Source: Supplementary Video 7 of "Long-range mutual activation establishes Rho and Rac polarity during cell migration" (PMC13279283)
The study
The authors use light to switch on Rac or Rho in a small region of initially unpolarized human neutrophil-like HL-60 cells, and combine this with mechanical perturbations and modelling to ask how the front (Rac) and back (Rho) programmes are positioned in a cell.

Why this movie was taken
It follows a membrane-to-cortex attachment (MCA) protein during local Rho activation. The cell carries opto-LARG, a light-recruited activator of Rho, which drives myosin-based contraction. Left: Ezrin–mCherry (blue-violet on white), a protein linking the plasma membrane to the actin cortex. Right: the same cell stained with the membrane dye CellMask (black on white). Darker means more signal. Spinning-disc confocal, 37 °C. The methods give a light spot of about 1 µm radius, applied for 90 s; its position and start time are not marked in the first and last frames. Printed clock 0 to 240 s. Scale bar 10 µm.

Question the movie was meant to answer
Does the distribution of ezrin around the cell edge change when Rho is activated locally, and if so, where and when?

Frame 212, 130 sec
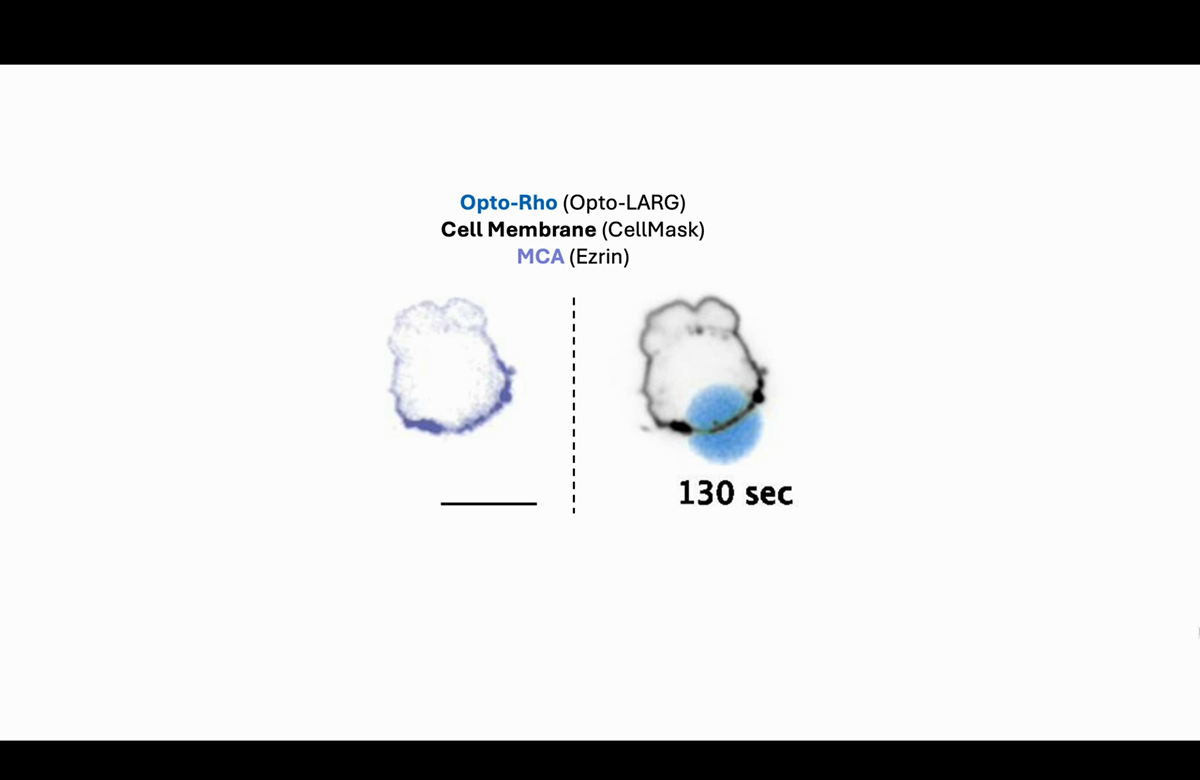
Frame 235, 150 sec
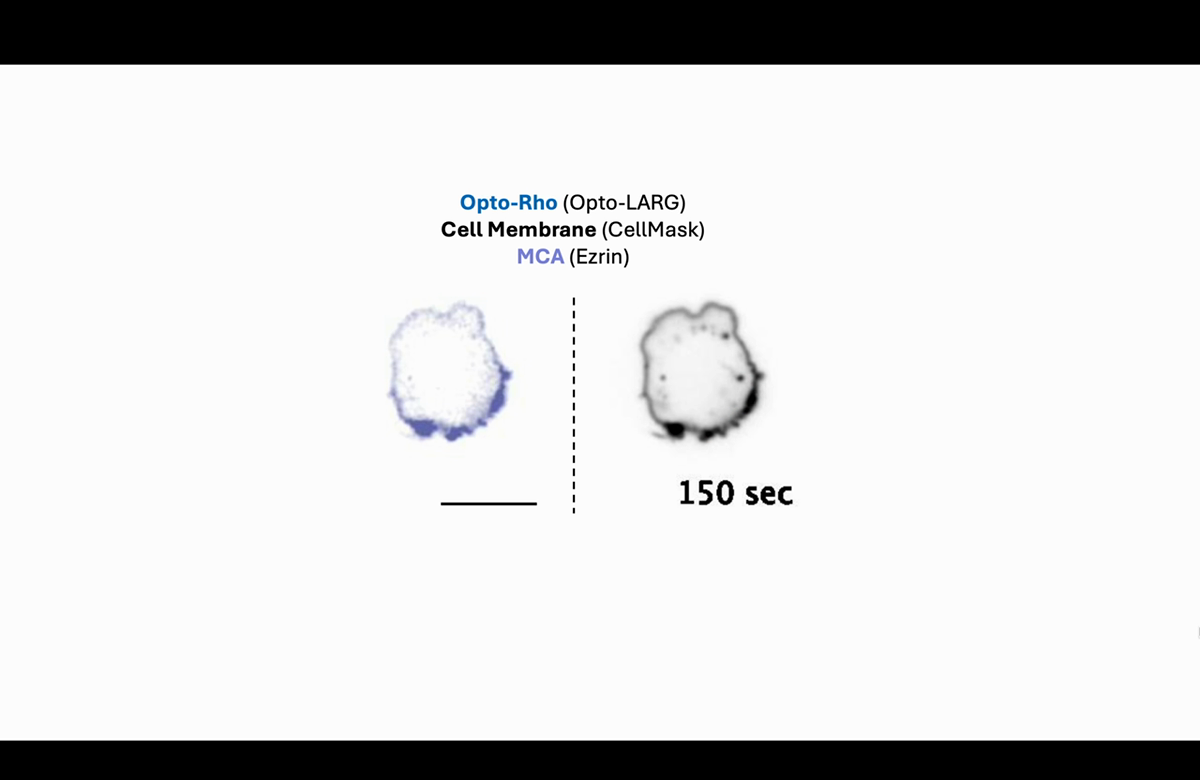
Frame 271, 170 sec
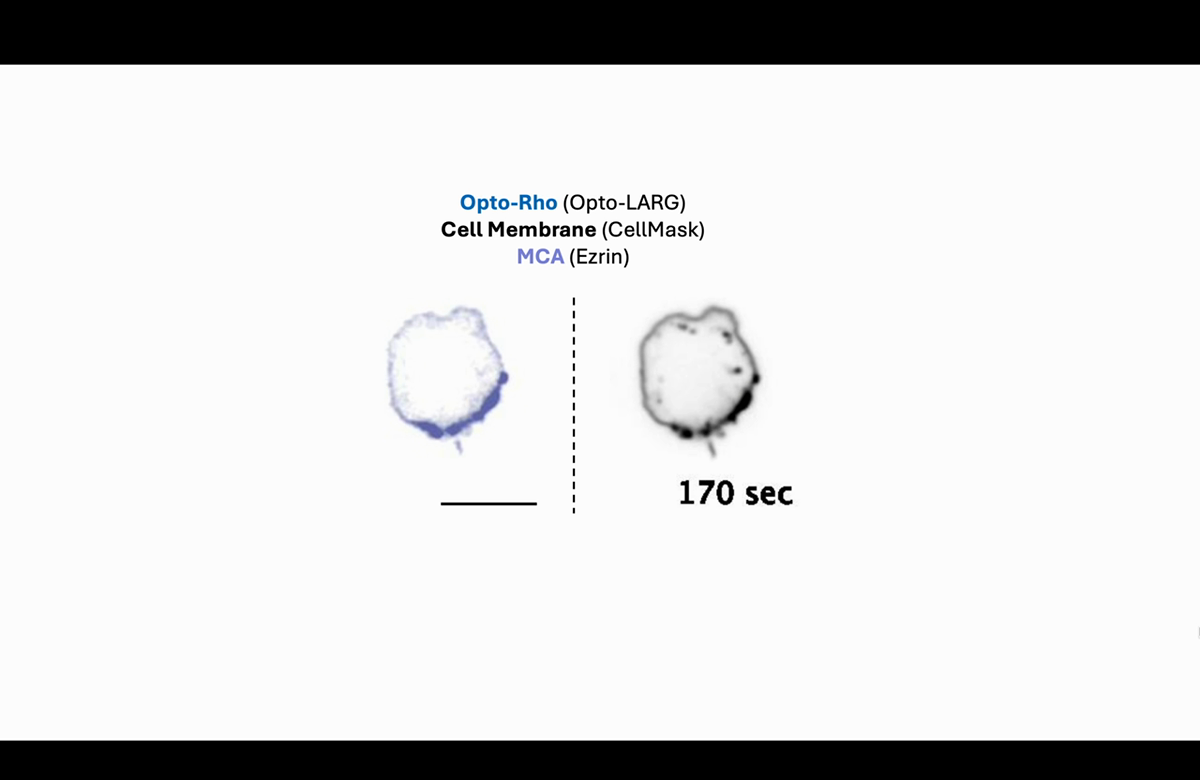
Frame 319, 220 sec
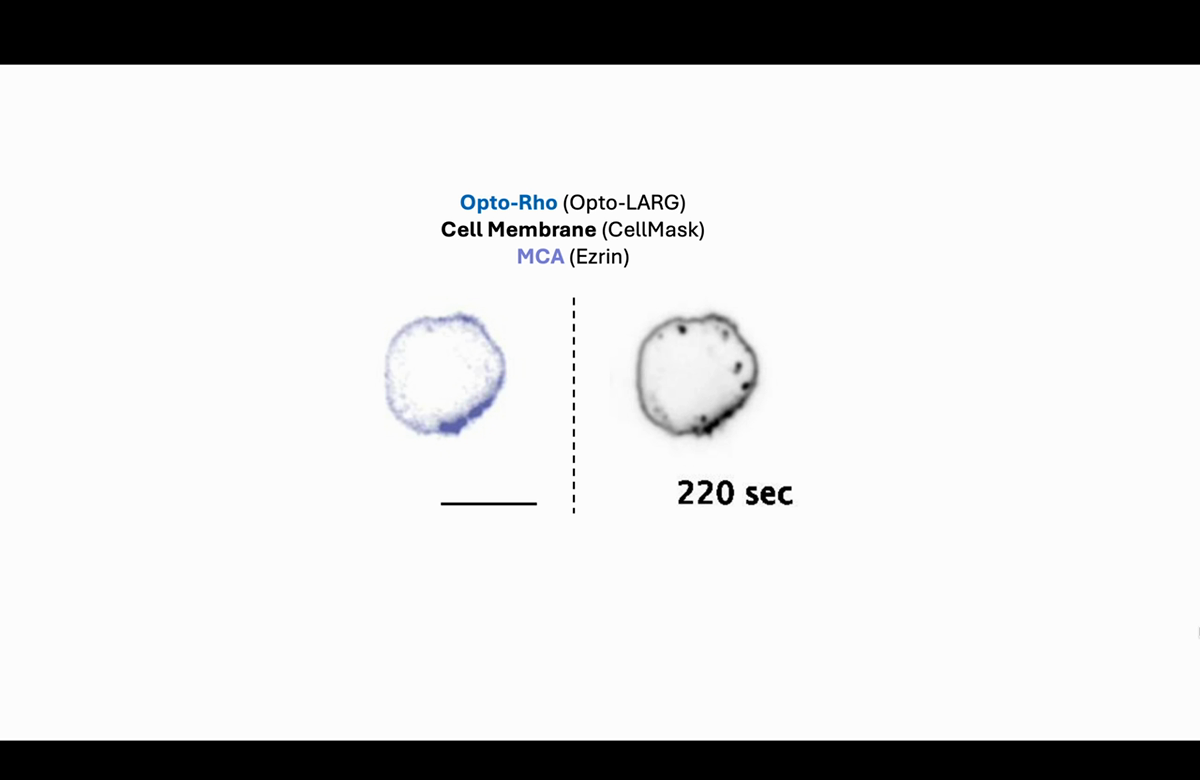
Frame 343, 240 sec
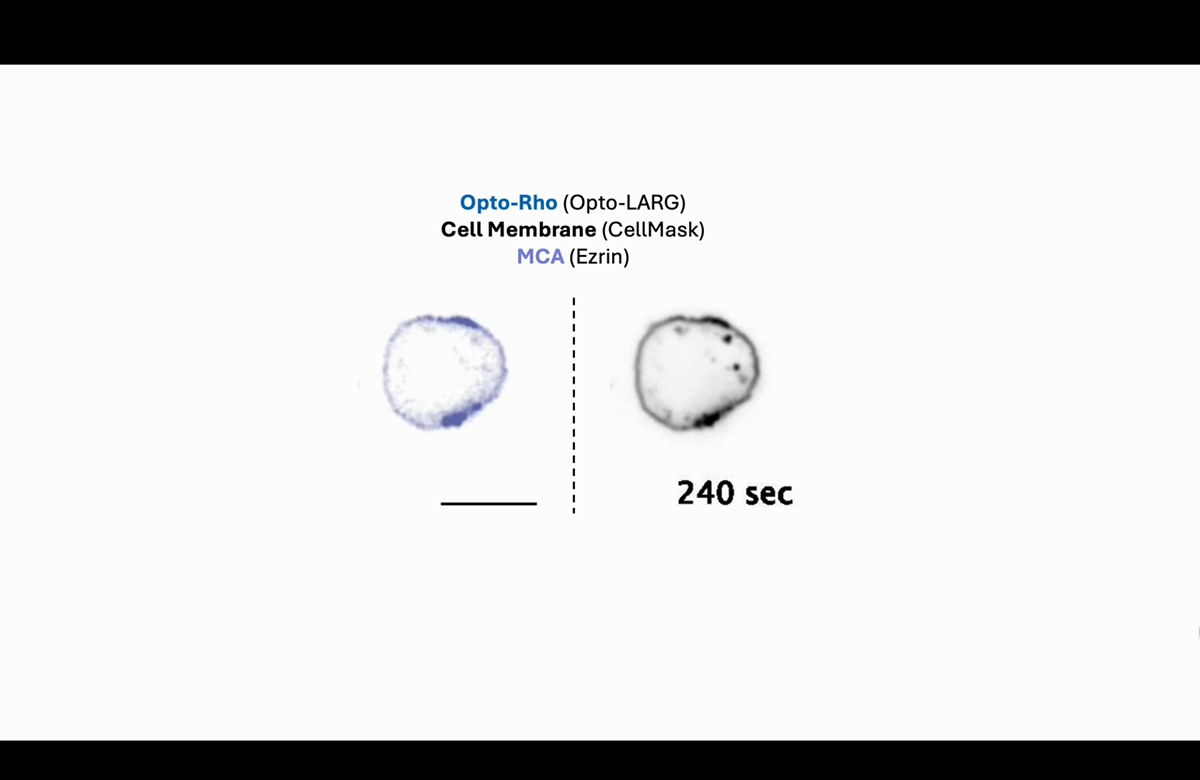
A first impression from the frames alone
Ezrin and membrane clumps form beside the lit zone, then converge on its centre mostly after light-off. Frames: at 110-130 s the densest ezrin clumps flank the lit arc, with a thinner lining between them. After the light goes off, the clump on one margin slides along the edge by roughly 3 µm, mostly between 160 and 200 s, while the knob on the other side also moves inward. One compact clump remains near the old target centre at 240 s. CellMask moves with it. Inference: surface cortex, with folded membrane and tethers, is drawn toward a contraction centre, and this flow outlasts the optical input. Purely local ezrin recruitment would predict the peak at the centre during the light. Uneven bleaching in the lit spot, or selective loss of the outer clumps, could mimic it.

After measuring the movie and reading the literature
Ezrin clumps keep converging after Rho light stops
In the one cell filmed, patches of ezrin and membrane slide along the edge from both sides toward a spot where light switched on contraction; the sliding starts while the light is on and goes on for about another minute after it ends, while some outer patches fade.

Everything here comes from one cell and one light pulse. The tests that would settle the mechanism (actin, myosin or Rho imaging, photoconverted ezrin, ROCK inhibition at light-off, a light-only control) cannot be run on these files, and the content measurement goes against transport as the only process.

Switching on Rho at one side makes ezrin and the membrane dye gather in clumps at the future back. The first reader proposed that clumps form beside the lit zone, then slide to its centre mostly after the light ends.

The sliding is real in 1 of 1 cell. Edge kymographs of both channels show tracks converging from the two sides. The outer clumps are 10.0 µm apart at 120 s, 9.2 at 130, 9.9 at 140, 7.6 at 180 and 6.6 at 200 s. The reversal at 130-140 s is an outward step of the left clump just as the light goes off.

Two parts need correcting. The clumps flank the target only at 130 and 140 s; at 110 s the strongest peak is inside the drawn arc, and at 120 s three peaks are alike. The drawn circle also disagrees with the roughly 1 µm radius in Methods. And convergence does not wait for light-off: ezrin and CellMask converge at 0.29-0.58 µm per 10 s in the light and 0.47-0.61 from 140 to 200 s, against about zero before. After 200 s the right side stalls and the rate is mostly not distinguishable from zero.

What happens mainly afterwards is narrowing, and part of that is loss. From 160 to 240 s the flanks lose over half their ezrin, the centre barely gains, and the back falls by 35%, though clipping hides some central gain. Bleaching is a poor explanation, since the centre doubles during the light. Contraction-driven movement of cortex and membrane, plus dissolution, fits best; bleb retraction over the same minute could drive some of the later phase. The carrier is untested.

The source says ezrin accumulates at the contraction site by cortical flow and plots it staying high after light-off in 43 cells. Its averaged kymographs are highest around the target centre, without flanks, and its model keeps focusing afterwards. Flanking clumps therefore look like this cell's texture. What is left as new is tracked two-sided motion for about 60 s after light-off, unlike stress fibres, where flow reverses. No other movie carries ezrin, and a membrane probe in Video 8 shows no such clumps. This is a modest extension of a reported mechanism.

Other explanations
1. Selective dissolution of outer clumps, or their leaving focus. FOR: the content loss above, and the vanishing central clump. AGAINST: continuous inward tracks from 140 to 200 s in both channels before most fading. Certainly contributes to the final single clump; about 15% as the main cause.

2. Local ezrin recruitment or activation in the lit zone without transport. FOR: the centre about doubles during the light (72 at 40 s, 143 at 130 s) and a central clump is strongest at 110 s. AGAINST: moving tracks, and CellMask moving too. About 10%.

3. Passive rounding as front blebs retract. Blebs shrink from about 150 to 220 s, overlapping the post-light convergence, so part or all of that phase could be shape recovery rather than continued contraction. AGAINST: convergence begins before the first bleb at about 100 s. Not separated by any test here; about 10% as the main cause of all motion, more for the post-light phase alone.

4. Bleaching or overlay producing the central dip. The ezrin panel has no overlay; the centre rises above baseline during light and the dip follows a central clump. Under 5%. No light-only control exists in the files.

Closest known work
Nearest: PMC13279283, the source (opened). Same cell, direction and proposed mechanism; persistence of back ezrin plotted in 43 cells. Left as new: direct tracking showing two-sided motion from 140 to 200 s, after light-off, in 1 cell, with membrane dye moving alongside.
- PMC5477492, Oakes 2017 (opened): LARG-DH RhoA activation draws myosin in from both sides; the flow REVERSES when light stops in adherent stress fibres, and not without zyxin. Here there is a brief outward step of one clump at light-off, then renewed inward motion.
- PMC4328143, Ruprecht 2015 (opened): rearward cortical flow, ezrin at the rear of stable-bleb cells, contractility-flow feedback; no light pulse or light-off.
- De Belly 2023, Cell 186:3049: cited in the supplement, not found in the search, not opened, so it may already contain this.
- PMC9473612: not opened, listing only.

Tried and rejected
- First segmentation failed on blebbing frames and two scripts crashed on missing edge points; replaced by an outer-edge trace with gaps filled.
- Flank-first formation: not supported; centre clump strongest at 110 s, and averaged kymographs have no flanks.
- Convergence mostly after light-off: rejected for speed; true for profile narrowing, part of which is loss.
- My own first wording, inward motion through 240 s on both sides: withdrawn; after 200 s it is one-sided and not clearly above zero.
- Clump content conserved while moving: not supported (35% loss).
- Steady bleaching dip: rejected on the timing of the central clump; no light-only control.
- Rotation or drift: common component 0.00-0.03 during light.
- Repeat in other movies: none carries ezrin.

